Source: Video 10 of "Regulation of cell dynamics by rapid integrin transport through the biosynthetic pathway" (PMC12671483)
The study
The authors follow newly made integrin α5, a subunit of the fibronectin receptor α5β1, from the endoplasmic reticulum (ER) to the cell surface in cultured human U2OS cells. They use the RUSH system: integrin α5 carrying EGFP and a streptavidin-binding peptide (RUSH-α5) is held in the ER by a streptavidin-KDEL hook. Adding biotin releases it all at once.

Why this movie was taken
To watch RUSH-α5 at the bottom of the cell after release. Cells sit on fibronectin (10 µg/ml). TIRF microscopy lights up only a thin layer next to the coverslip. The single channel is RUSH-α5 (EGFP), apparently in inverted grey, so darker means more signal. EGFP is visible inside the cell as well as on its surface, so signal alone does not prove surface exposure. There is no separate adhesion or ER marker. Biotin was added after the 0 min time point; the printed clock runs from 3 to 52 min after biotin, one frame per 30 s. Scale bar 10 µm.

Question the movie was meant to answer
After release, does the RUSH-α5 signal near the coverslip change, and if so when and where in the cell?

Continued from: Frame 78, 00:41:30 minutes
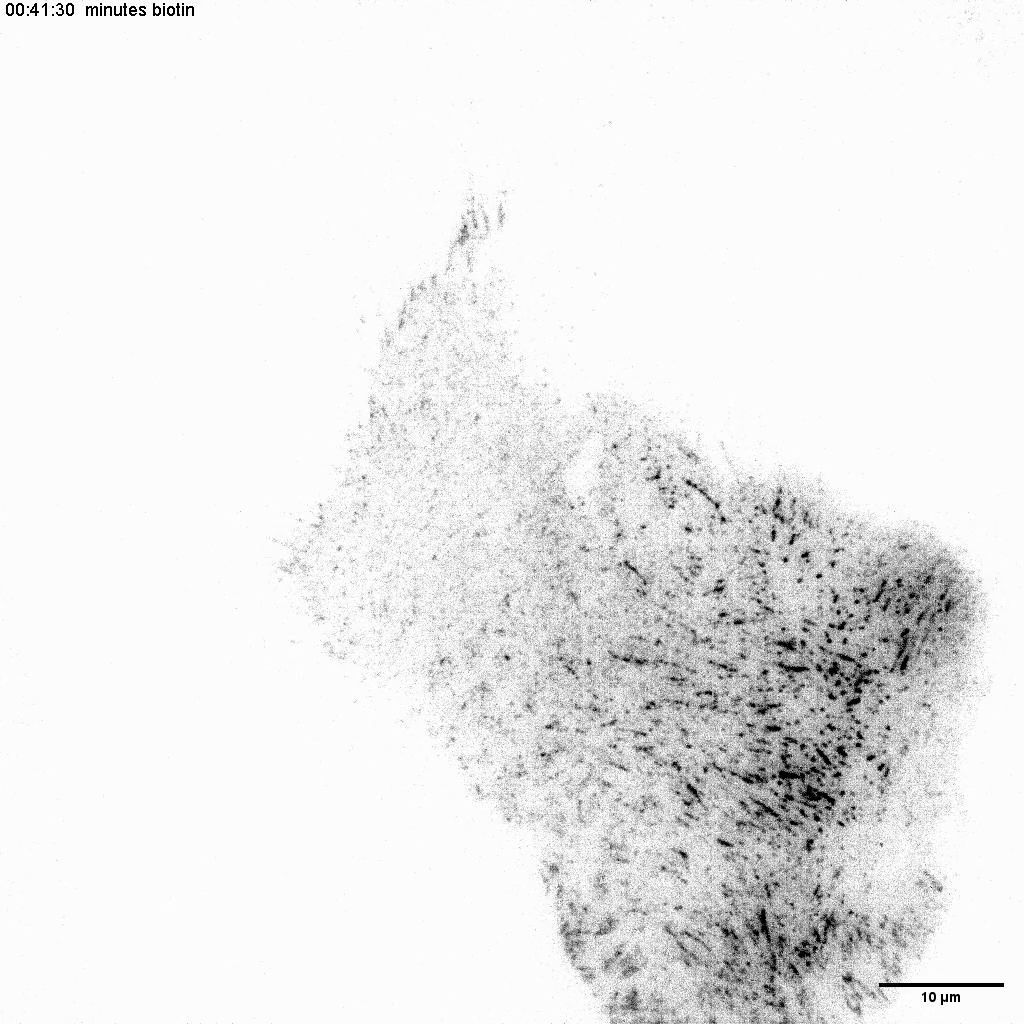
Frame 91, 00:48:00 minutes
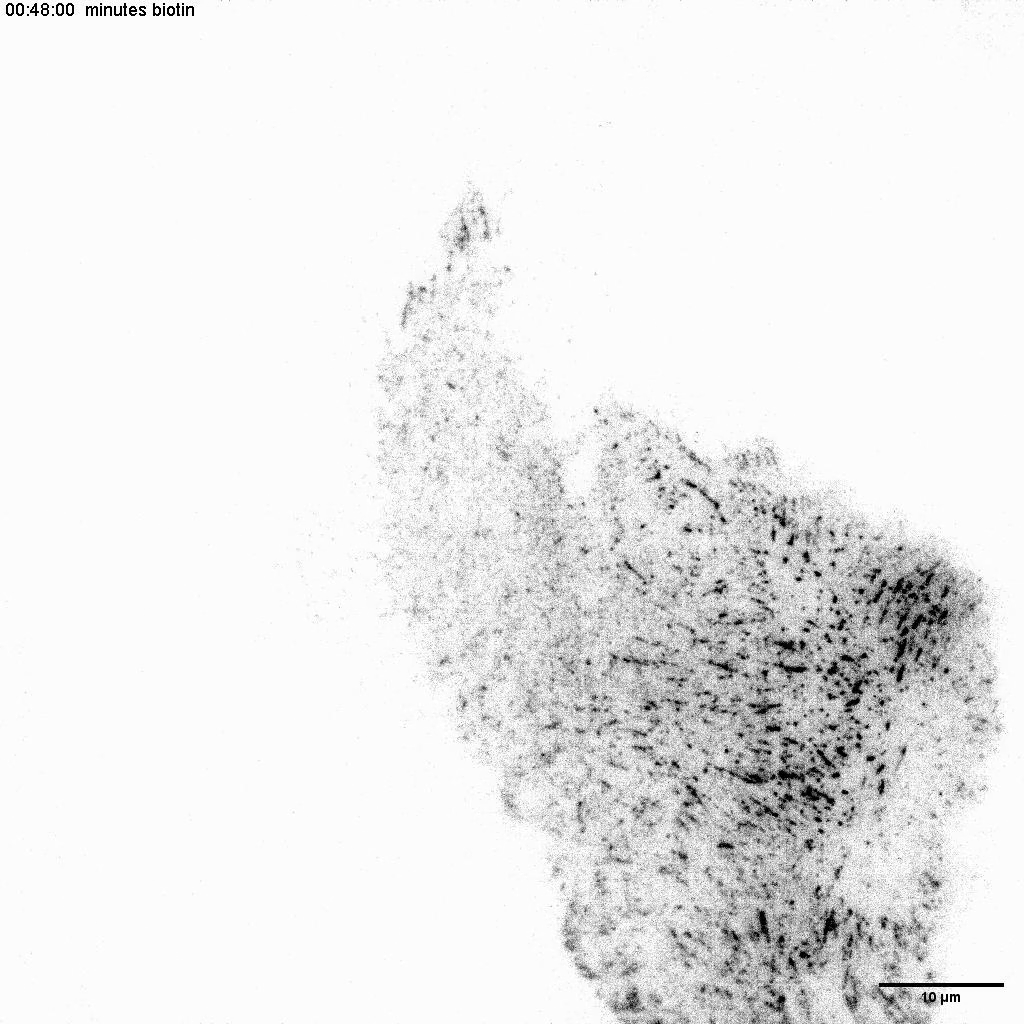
The cell now withdraws its rear while its α5-rich front consolidates. The opposite corner, which had already lost most of its streaks, pulls in by roughly 8 µm, mostly between 42 and 46 minutes, leaving faint specks outside the new edge, perhaps retraction fibres or membrane remnants. Weak adhesion there and actomyosin contraction probably allow this, but neither is measured. The strip of cell closing off the pale gap at the base of the apex thins, as the apical arm narrows.

In the lamella, RUSH-α5 streaks become denser, longer and more parallel while the tip advances little, as expected if young adhesions strengthen once protrusion slows. The bay sheet moves out another 2–3 µm and now gains small rim clusters and a few inner streaks, supporting the idea that α5 loading lags behind protrusion. A small protrusion with fine streaks also appears on the upper flank by 48 minutes.

Many older plaques and the long flank segment persist, though both original patches continue to lose a little signal while the lamella gains, so turnover probably continues alongside arrival.

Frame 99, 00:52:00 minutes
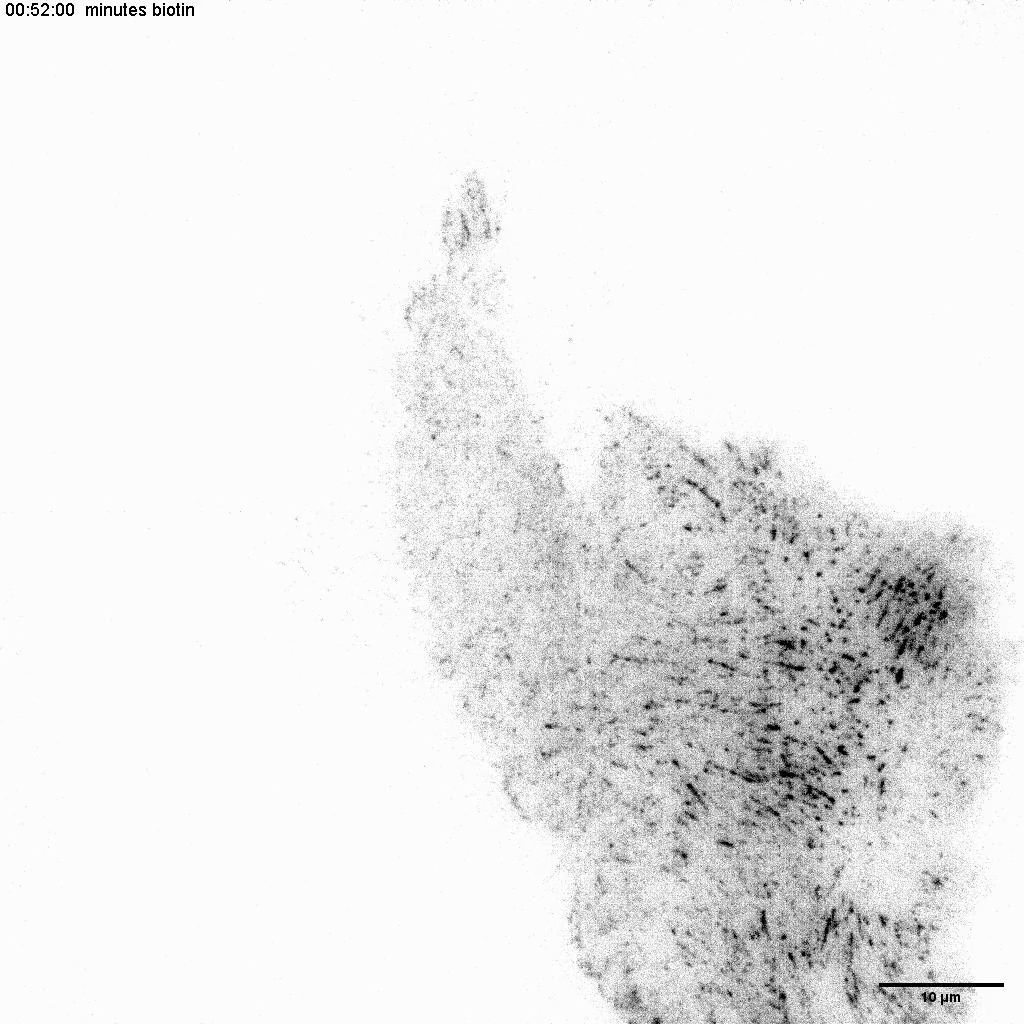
RUSH-α5 now largely holds its distribution, while the cell keeps remodelling around it. The lamella's parallel streaks stay as a compact set as diffuse α5 spreads about 2–3 µm past their upper edge, again with haze leading and organised streaks lagging. The small upper-flank protrusion gains denser spots and short streaks, probably as young adhesions capture receptor. The bay sheet creeps outward but stays sparsely loaded, the rear withdraws by another 1–2 µm, and the pale gap beside the apical arm opens to the margin by about 50 minutes.

The original-patch, inner and lower-end plaques and the long flank segment persist. They look fainter against more haze at the end, but this change comes abruptly between 50 and 51 minutes and affects the lamella streaks too, so it is probably a focus change rather than adhesion turnover; images at 49 and 50 minutes are also soft.

Overall, near-coverslip α5 rises first at one peripheral side by 10–15 minutes, as that side begins to spread, then extends through adhesion-like sites there. This local gain fits delivery near adhesions or diffusion and capture there, and is compatible with conventional transport; neither Golgi bypass nor surface exposure is shown here.

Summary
Biotin frees RUSH-α5 from its ER hook as one cohort; α5 normally pairs with β1, reaches the plasma membrane, and links fibronectin to actin at adhesions. At 3 minutes, α5 gives only weak basal haze, puncta and a few fixed segments, probably ER near the coverslip and perhaps a little leaked receptor. Basal signal halves in one step at 4–5 minutes, mostly a focus or illumination change, then stays flat to 9.5 minutes. From about 10–10.5 minutes α5 gathers at one side of the periphery, rising steeply at 13–15 minutes into inward-pointing streaks, as that side begins to spread by a few micrometres. By 22 minutes these are dense, fixed plaques, as expected if substrate-anchored adhesions capture receptor. From 23–24 minutes the cell extends a lamella on this side; diffuse α5 enters first and organised streaks follow, forming a parallel set by 41.5–48 minutes. Streaks also spread inward and into the lower end, while the original patches slowly lose signal after about 35 minutes. The opposite corner gains only modest, transient streaks near 35–38 minutes, then withdraws about 8 µm by 48 minutes. At 52 minutes the cell is polarised, with α5 concentrated in its advancing half.

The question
Yes: RUSH-α5 near the coverslip increases after release, first and most strongly at one side of the periphery. The 3 and 9.5 minute frames lack this accumulation; the 15 minute frame shows it clearly, and those at 22–28.5 minutes show it maturing into plaques. By 41.5–52 minutes α5 also occupies the lamella, lower end and inner streaks, while the rear stays weak. The movie answers when and where clearly for this one cell. It answers only partly what the signal means: without adhesion, ER or surface markers, it cannot prove adhesion identity or surface exposure. Companion recordings help: pH-sensitive α5 brightens in adhesion-shaped streaks from about 10 minutes on that movie's clock, and α5 forms streaks on fibronectin but not in the cell shown on collagen. The route stays open. In another companion recording a Golgi-like pool fills by 5–8 minutes, before peripheral α5 rises, and post-Golgi carriers of other RUSH cargoes fuse near focal adhesions (PMC6605799), so an early, local onset permits Golgi bypass but does not favour it.

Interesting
1. α5 loads the side that protrudes. Loading and a modest 2–3 µm edge advance begin together at about 10–12 minutes, and the lamella proper follows about 12 minutes later. New integrin may promote polarity, or an existing front may attract delivery. The shared side is fairly certain here; order and causation are not. Test by releasing α5 in cells on micropatterns with an imposed front, or by comparing cells without biotin and with a fibronectin-binding-deficient α5.

2. Haze precedes streaks in the lamella, and the bay sheet stays sparsely loaded despite advancing. Mobile receptor may need young adhesions to trap it, or delivery may differ between edges. I am moderately confident of the order, since focus was soft at 24–26 minutes. Test with paxillin co-imaging, single-particle tracking and pH-sensitive surface-tagged α5.

3. The original patches lose roughly a fifth of their signal between about 31 and 46 minutes, while the inner region gains about half and the lamella also rises. Opposite changes in the same frames argue against bleaching or focus alone. Receptor may move from peripheral to longer-lived, perhaps fibrillar, adhesions, or new arrivals may simply go elsewhere. Confidence is moderate for the shift, low for its cause. Test with tensin-1 co-imaging, photoconversion of one patch, and bleaching controls.

